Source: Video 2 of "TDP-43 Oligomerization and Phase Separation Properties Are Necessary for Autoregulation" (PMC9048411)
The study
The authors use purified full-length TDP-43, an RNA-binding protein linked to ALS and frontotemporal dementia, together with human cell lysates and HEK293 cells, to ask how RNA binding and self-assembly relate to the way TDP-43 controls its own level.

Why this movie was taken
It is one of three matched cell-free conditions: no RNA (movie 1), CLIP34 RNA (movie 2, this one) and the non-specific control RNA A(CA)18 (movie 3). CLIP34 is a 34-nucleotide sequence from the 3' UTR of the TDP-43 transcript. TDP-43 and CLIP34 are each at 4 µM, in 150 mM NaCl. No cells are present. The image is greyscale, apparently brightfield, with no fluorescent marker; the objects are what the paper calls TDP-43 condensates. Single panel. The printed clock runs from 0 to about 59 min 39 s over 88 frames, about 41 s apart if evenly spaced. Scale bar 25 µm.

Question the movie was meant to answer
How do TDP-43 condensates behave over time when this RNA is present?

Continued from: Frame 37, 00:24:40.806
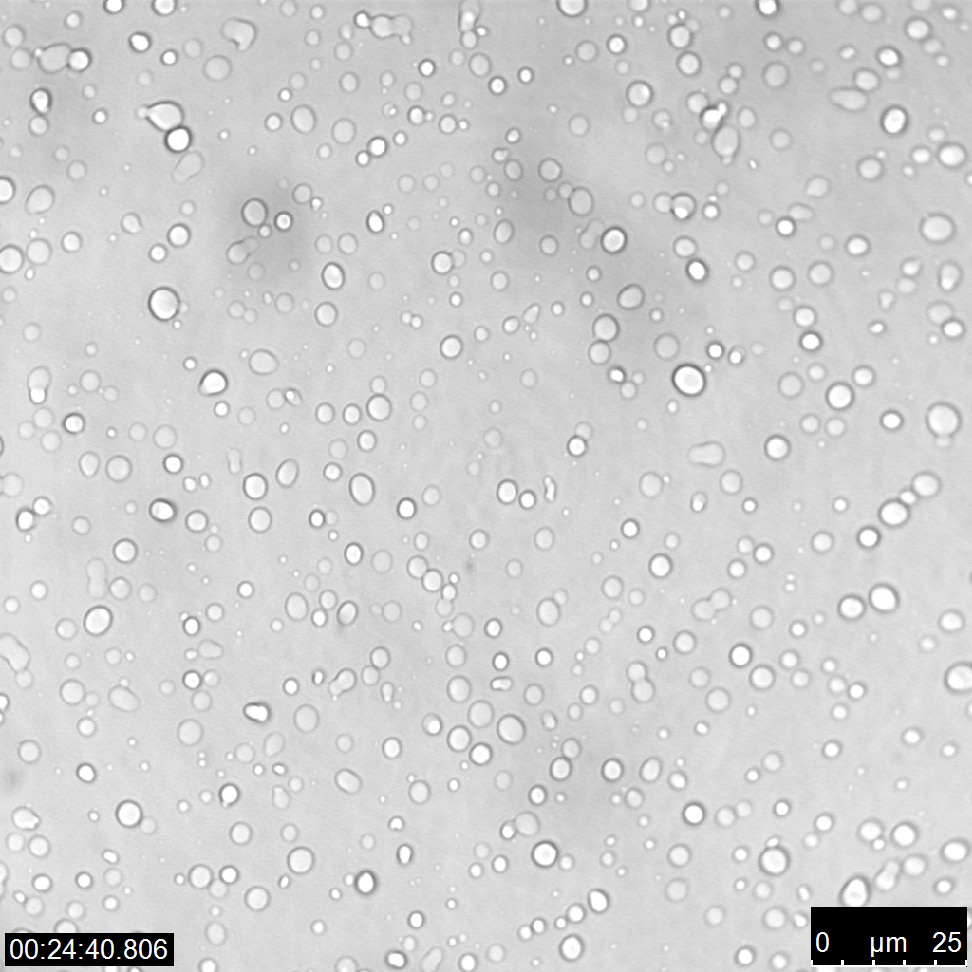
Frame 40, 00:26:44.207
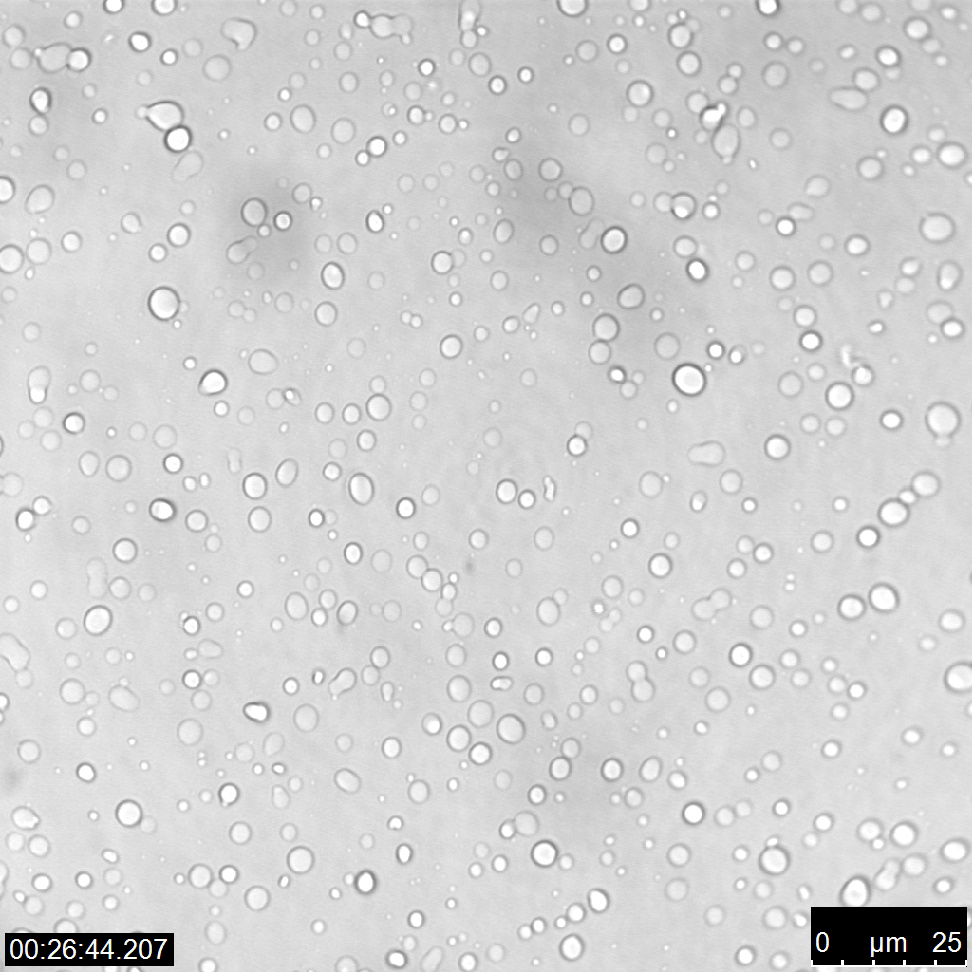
TDP-43 condensates have nearly stopped changing over these two minutes: settled bodies keep their size, place and outline, and the pale pairs and the row at right look the same. With most refractile bodies already close to round, surface tension has little left to drive, so this stillness alone is not evidence of hardening.

Two late arrivals show that the suspension is not quite empty. A small compact condensate has settled right of centre, and an irregular, elongated cluster has landed against a round condensate near the right edge. That cluster already looked elongated while hovering out of focus 41 seconds earlier, so its shape was not made by pinning to the glass. It could be a recent assembly still relaxing, or stiffer material that sticks without fusing. The chain near the centre, once equally crooked, has smoothed into a bent rod over more than 20 minutes, so a crooked outline alone does not show that material is solid. Whether the newcomer relaxes in the same way should help separate these possibilities.

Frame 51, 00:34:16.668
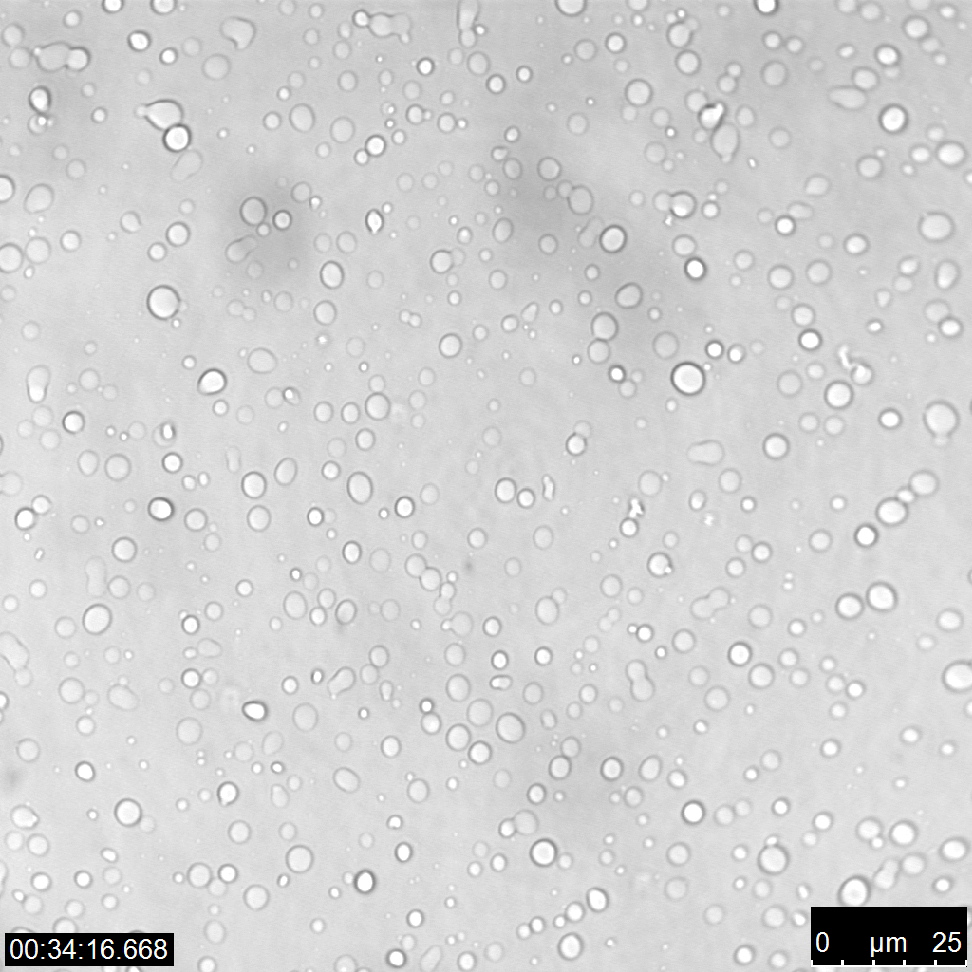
The TDP-43 condensates already on the glass have largely reached a resting state, but the material now reaching them looks different. Late arrivals include small, irregular, strongly refractile clusters: one has landed beside a round condensate right of centre, another has added a small projection to a condensate below it, and more have settled at left. The irregular cluster near the right edge still has its crooked outline after more than seven minutes, whereas many earlier necks filled in about three. This favours stiffer material that sticks without fusing, although pinning could now be holding the shape. Such clusters may have aged in suspension, or be small particles that aggregated there and settled slowly.

Older condensates have not all hardened: at the left edge, a pale body and its refractile partner now share one smooth outline although the refractile half is still distinct, so their surfaces have joined before their contents evened out. At upper left a refractile condensate is blending into the pale patch beside it, the gap between them having closed. Fluid and apparently arrested TDP-43 therefore coexist, with no sign of dissolution.

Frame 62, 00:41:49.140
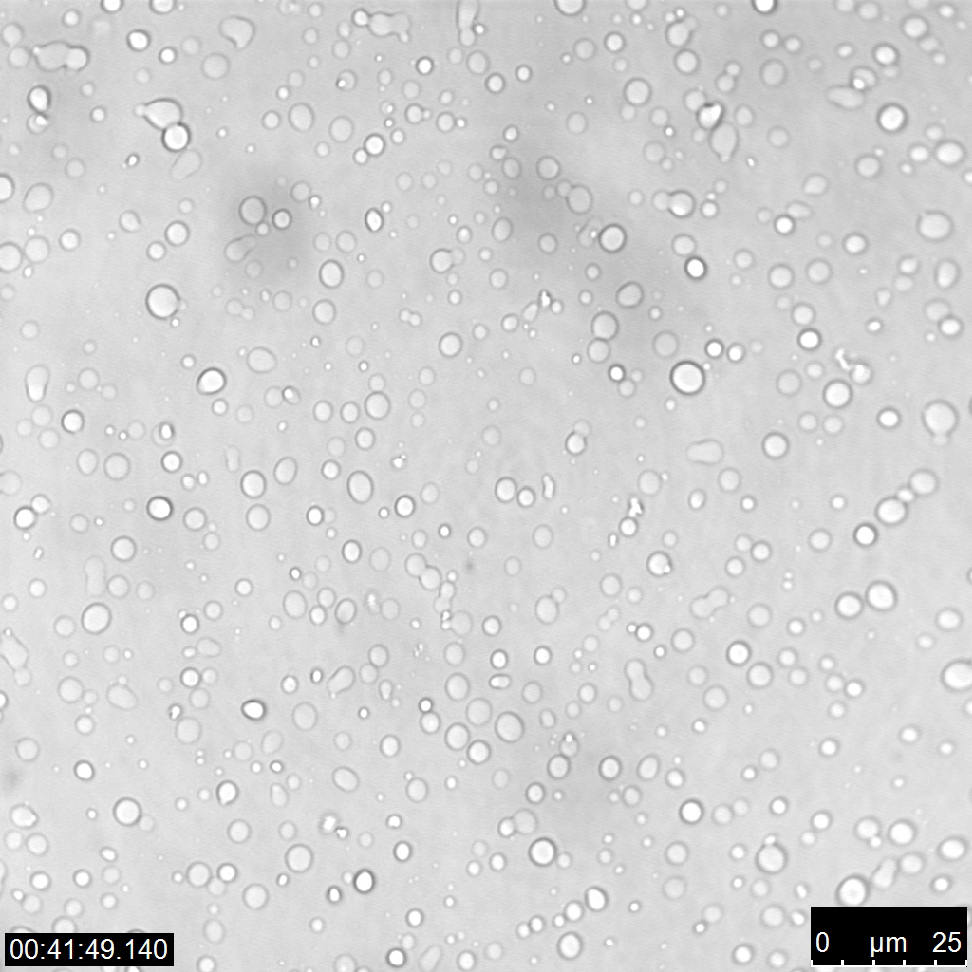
The TDP-43 condensates are now mostly at rest, while a sparse stream of small, irregular, strongly refractile clusters keeps reaching the glass. New ones have landed beside a pale body above centre and against a condensate below centre, where one forms a small projection. At lower left, a small body has settled on isolated glass and a larger, blurred one hovers beside it. The landed clusters stay distinct where they touch. The cluster near the right edge remains crooked about 15 minutes after arriving, which strengthens the case for stiff material that sticks without fusing. Pinning remains possible, because the chain near the centre did slowly smooth into a rod, and whether the clusters aged in suspension or formed separately is unknown.

Slow flow has not ceased. At upper left, the refractile condensate has blended further into the pale patch. Nearby, a tear-shaped condensate and its round, refractile neighbour, which have lain in contact since about 14 minutes with a dark seam between them, are at last joining: the seam has faded markedly over these seven minutes. Contact alone evidently does not set when these bodies fuse. In the left-edge pair the refractile half is still distinct inside the shared outline. Isolated condensates keep their size, so neither dissolution nor ripening is evident, and simple stillness does not establish that they have hardened.

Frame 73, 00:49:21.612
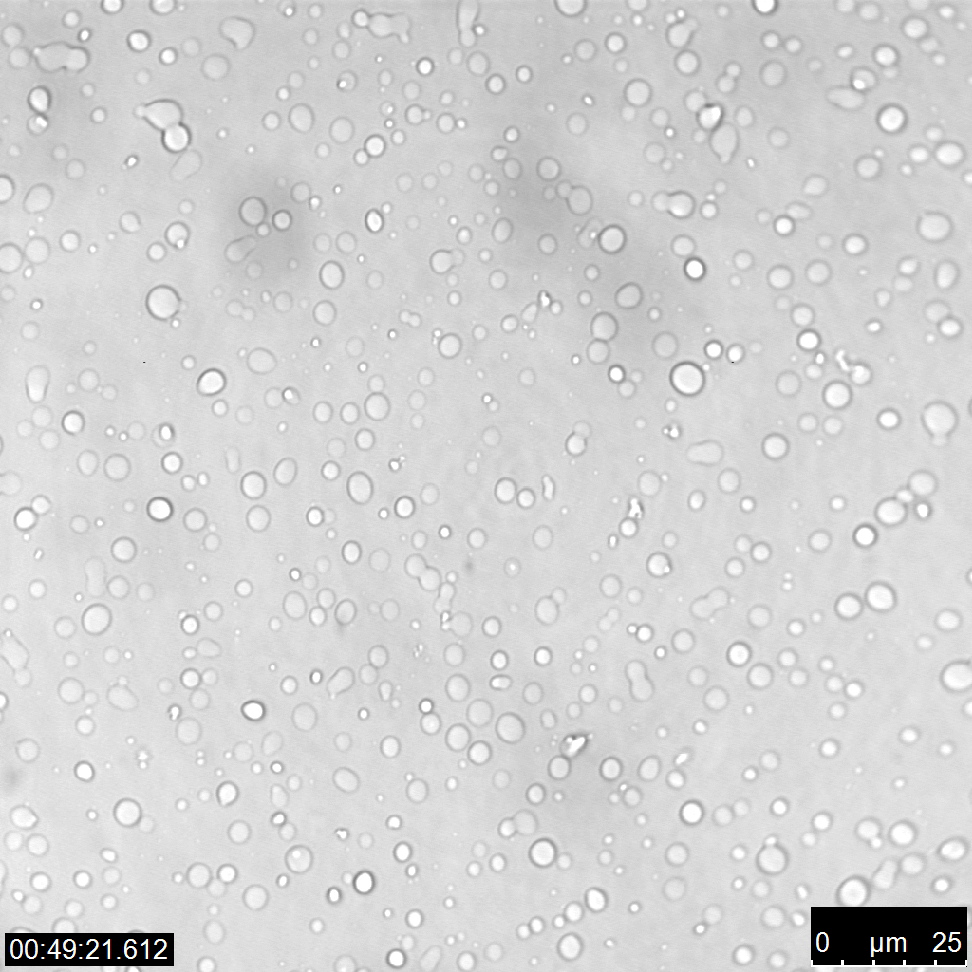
The settled TDP-43 condensates are almost at rest, and most change now comes from small, irregular, strongly refractile material reaching the glass. A conspicuous angular cluster has landed on the small condensate below centre, another lies right of centre, and small bright bodies have attached to round condensates at left and lower left. The one at left has stayed distinct for nearly three minutes, which fits stiff material sticking without fusing, although slow merging remains possible.

The larger body that hovered over the lower-left glass has gone from there, while the small one beside it has stayed. A compact refractile condensate came to rest beside a pale one about 8 µm away 41 seconds after the hovering body was seen, and is probably the same body, carried sideways as it sank. The crooked cluster near the right edge remains unrelaxed, while the former chain near the centre is a smooth bent rod.

Fluidity also persists. In the left-edge pair, the boundary between the pale and refractile halves has softened, suggesting that the material is slowly evening out after nearly 50 minutes. At upper left, the dark seam between the tear-shaped condensate and its round neighbour has now disappeared, so a contact of more than half an hour has ended in joining. Most isolated condensates keep their size, so neither dissolution nor ripening is evident.

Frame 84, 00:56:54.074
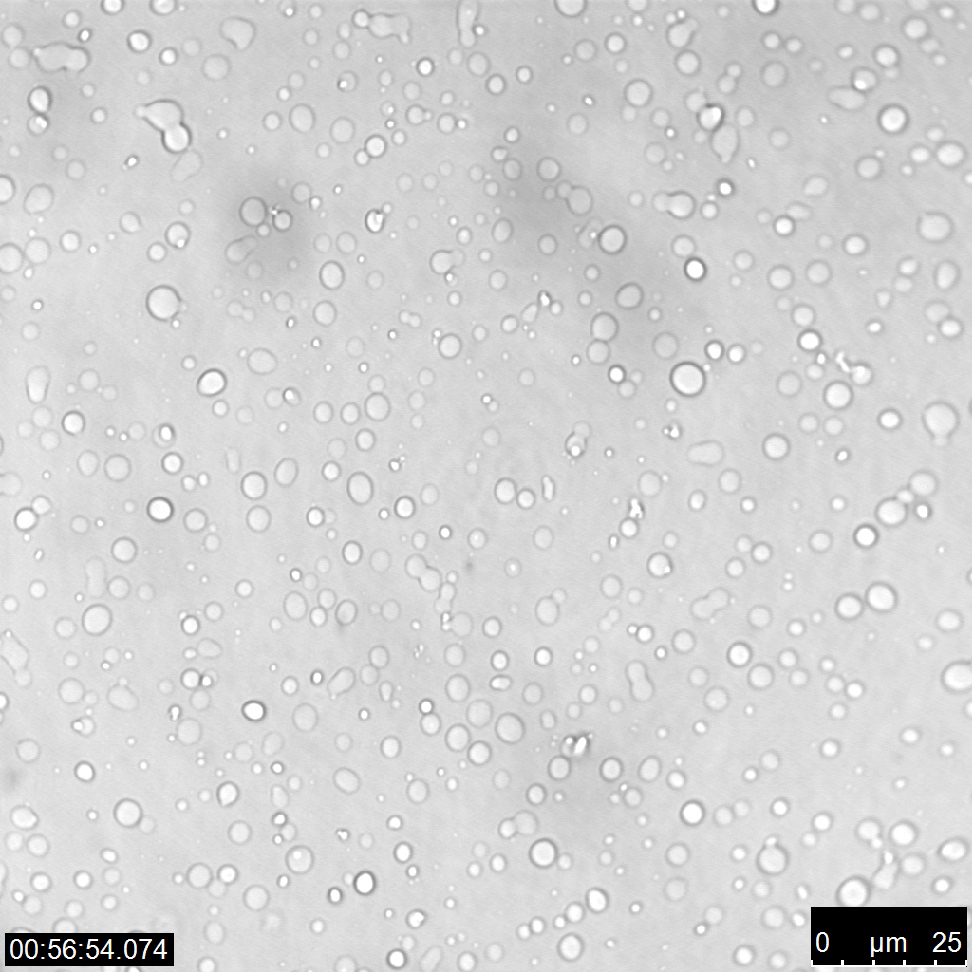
The settled TDP-43 condensates are close to rest after nearly an hour, yet some still flow. At upper left, the tear-shaped condensate and its round refractile neighbour now form a continuous body with an open neck, and the contrast between the pale patch and its refractile partner nearby has weakened to a faint step. Both joined bodies keep drawn-out outlines, which again suggests interior mixing behind edges held by the glass.

Small, refractile particles still arrive late and attach to settled condensates: one lies between two round bodies at upper left, another projects from a condensate to their right, and a bright body has just landed on one member of a pair near the centre. A compact round condensate has also landed at upper right, so late material is not all irregular. The angular cluster below centre has changed shape, through rearrangement, loss or a new arrival, so it may be only loosely held together.

The crooked cluster near the right edge has stayed unrelaxed for 30 minutes, consistent with stiffness or pinning. Most isolated condensates persist undissolved; CLIP34's specific effect still requires the matched controls.

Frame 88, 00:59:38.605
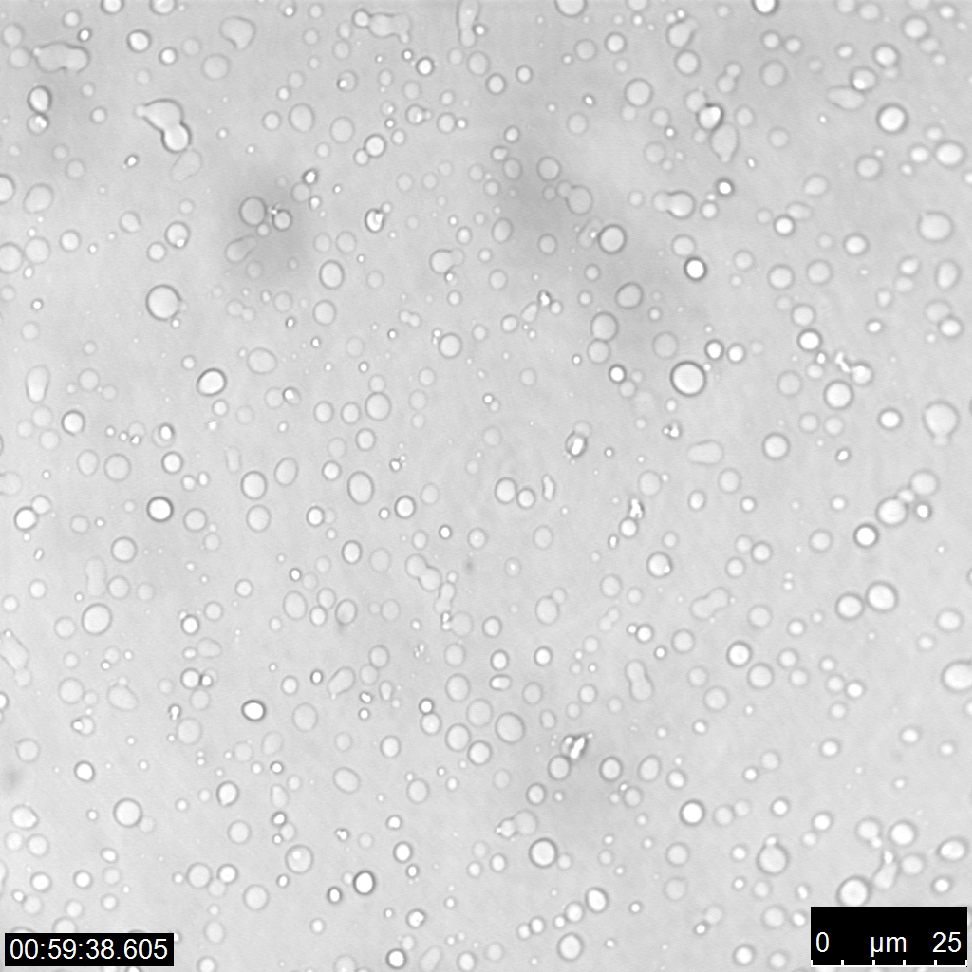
The TDP-43 condensates end the hour as a mostly resting surface population, still collecting sparse late material. On the pair near the centre that recently gained a bright body, another hovering body came alongside and, 41 seconds later, a single brighter, elongated body occupies the site. It probably landed on the first, though quick merging cannot be excluded. A small refractile body has also settled beside a pale condensate at upper left, and another arrival gives a pale pair below centre an irregular projection.

The crooked cluster near the right edge is unchanged, and isolated condensates have not shrunk. With CLIP34 present, then, TDP-43 condensates persisted for an hour without visible dissolution. Many coalesced as viscous droplets, while some late-arriving clusters stayed irregular, probably because they were stiffer or pinned. Stillness now cannot show whether the rounded ones have hardened, which would need FRAP or similar. The matched movies suggest that the specific RNA matters: without RNA or with A(CA)18, TDP-43 settles as branched, knobbly clusters that never round up. The late irregular clusters here resemble those more than they resemble the droplets around them.

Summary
TDP-43, an RNA-binding protein that self-assembles, had already condensed by clock zero in the presence of CLIP34. Over the first 15 minutes or so, condensates settled from suspension, stuck to the glass and to each other, and fused slowly by surface tension. The clearest fusion, right of centre, went from a chain of three bodies to a rod at about 8 minutes, an oval at 14–17 and nearly a circle at 25; its elongation decayed over roughly 5 minutes for a body about 5 µm across. Some smaller necks filled in about three minutes. Meanwhile older condensates grew paler and about a fifth wider between 6 and 27 minutes, probably because they wetted the glass and flattened. Pale pairs merged but kept elongated outlines, probably because their edges were pinned. A crooked chain near the centre, which looked arrested at first, smoothed into a bent rod of nearly the same length.

Arrivals fell about tenfold between 10 and 20 minutes. From about 27 minutes, small irregular clusters landed and mostly stayed irregular, while some slow merging continued to 57 minutes. Isolated condensates did not shrink before the end.

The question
With CLIP34 present, TDP-43 condensates persist for an hour, settle, wet the glass and coalesce as viscous droplets, without visible dissolution or obvious Ostwald ripening. Frames 08:13 to 24:40 show the fusion best; 41:49 and 59:38 show persistence, and a crooked cluster near the right edge that does not relax.

The matched movies make the RNA the likely cause. Without RNA, or with A(CA)18, TDP-43 settles as branched, knobbly clusters that grow by sticking and do not round up. At the end of the hour the typical larger body fills 96% of its convex outline with CLIP34, but only 79% without RNA and 83% with A(CA)18. So rounding needs this specific RNA rather than RNA in general, in line with reviewed evidence that full-length TDP-43 requires RNA or chaperones to form stable liquid droplets (PMC12930980). Limits remain: the movies are one field per condition, they do not show where CLIP34 is, and they cannot say whether the rounded condensates later hardened. Condensation before clock zero was also missed, and the much greater amount already settled at zero with CLIP34 could partly reflect the time since mixing.

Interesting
1. Late irregular clusters coexist with rounded condensates and resemble the clusters of the two control movies. They could be RNA-poor, aged or aggregated TDP-43. Their persistence is clear (the right-edge cluster keeps its shape for over 30 minutes), but stiffness is only moderately likely because pinning could hold them. Test with FRAP, labelled CLIP34, an amyloid dye and passivated glass; more RNA should reduce them if they are RNA-poor.

2. Contact and fusion seem to be separated. At upper left, a tear-shaped condensate and its round neighbour lay in contact from about 14 minutes with a dark seam that faded only between about 30 and 50 minutes; beside them, a refractile condensate joined a pale patch between about 17 and 34 minutes. The rod, by contrast, rounded in about 16 minutes. A surface barrier, perhaps charge or an RNA-rich shell, could delay merging, as could ageing or a hidden gap. Confidence is low to moderate. Test with optical-tweezer fusion at varied salt and RNA ratio.

3. Condensates probably spread on the glass over minutes, then pin at their edges. Fading together with widening supports this moderately; focus drift contributes to both. It would mean that shape here partly reports surface chemistry. Test with side-view confocal imaging and different coatings.

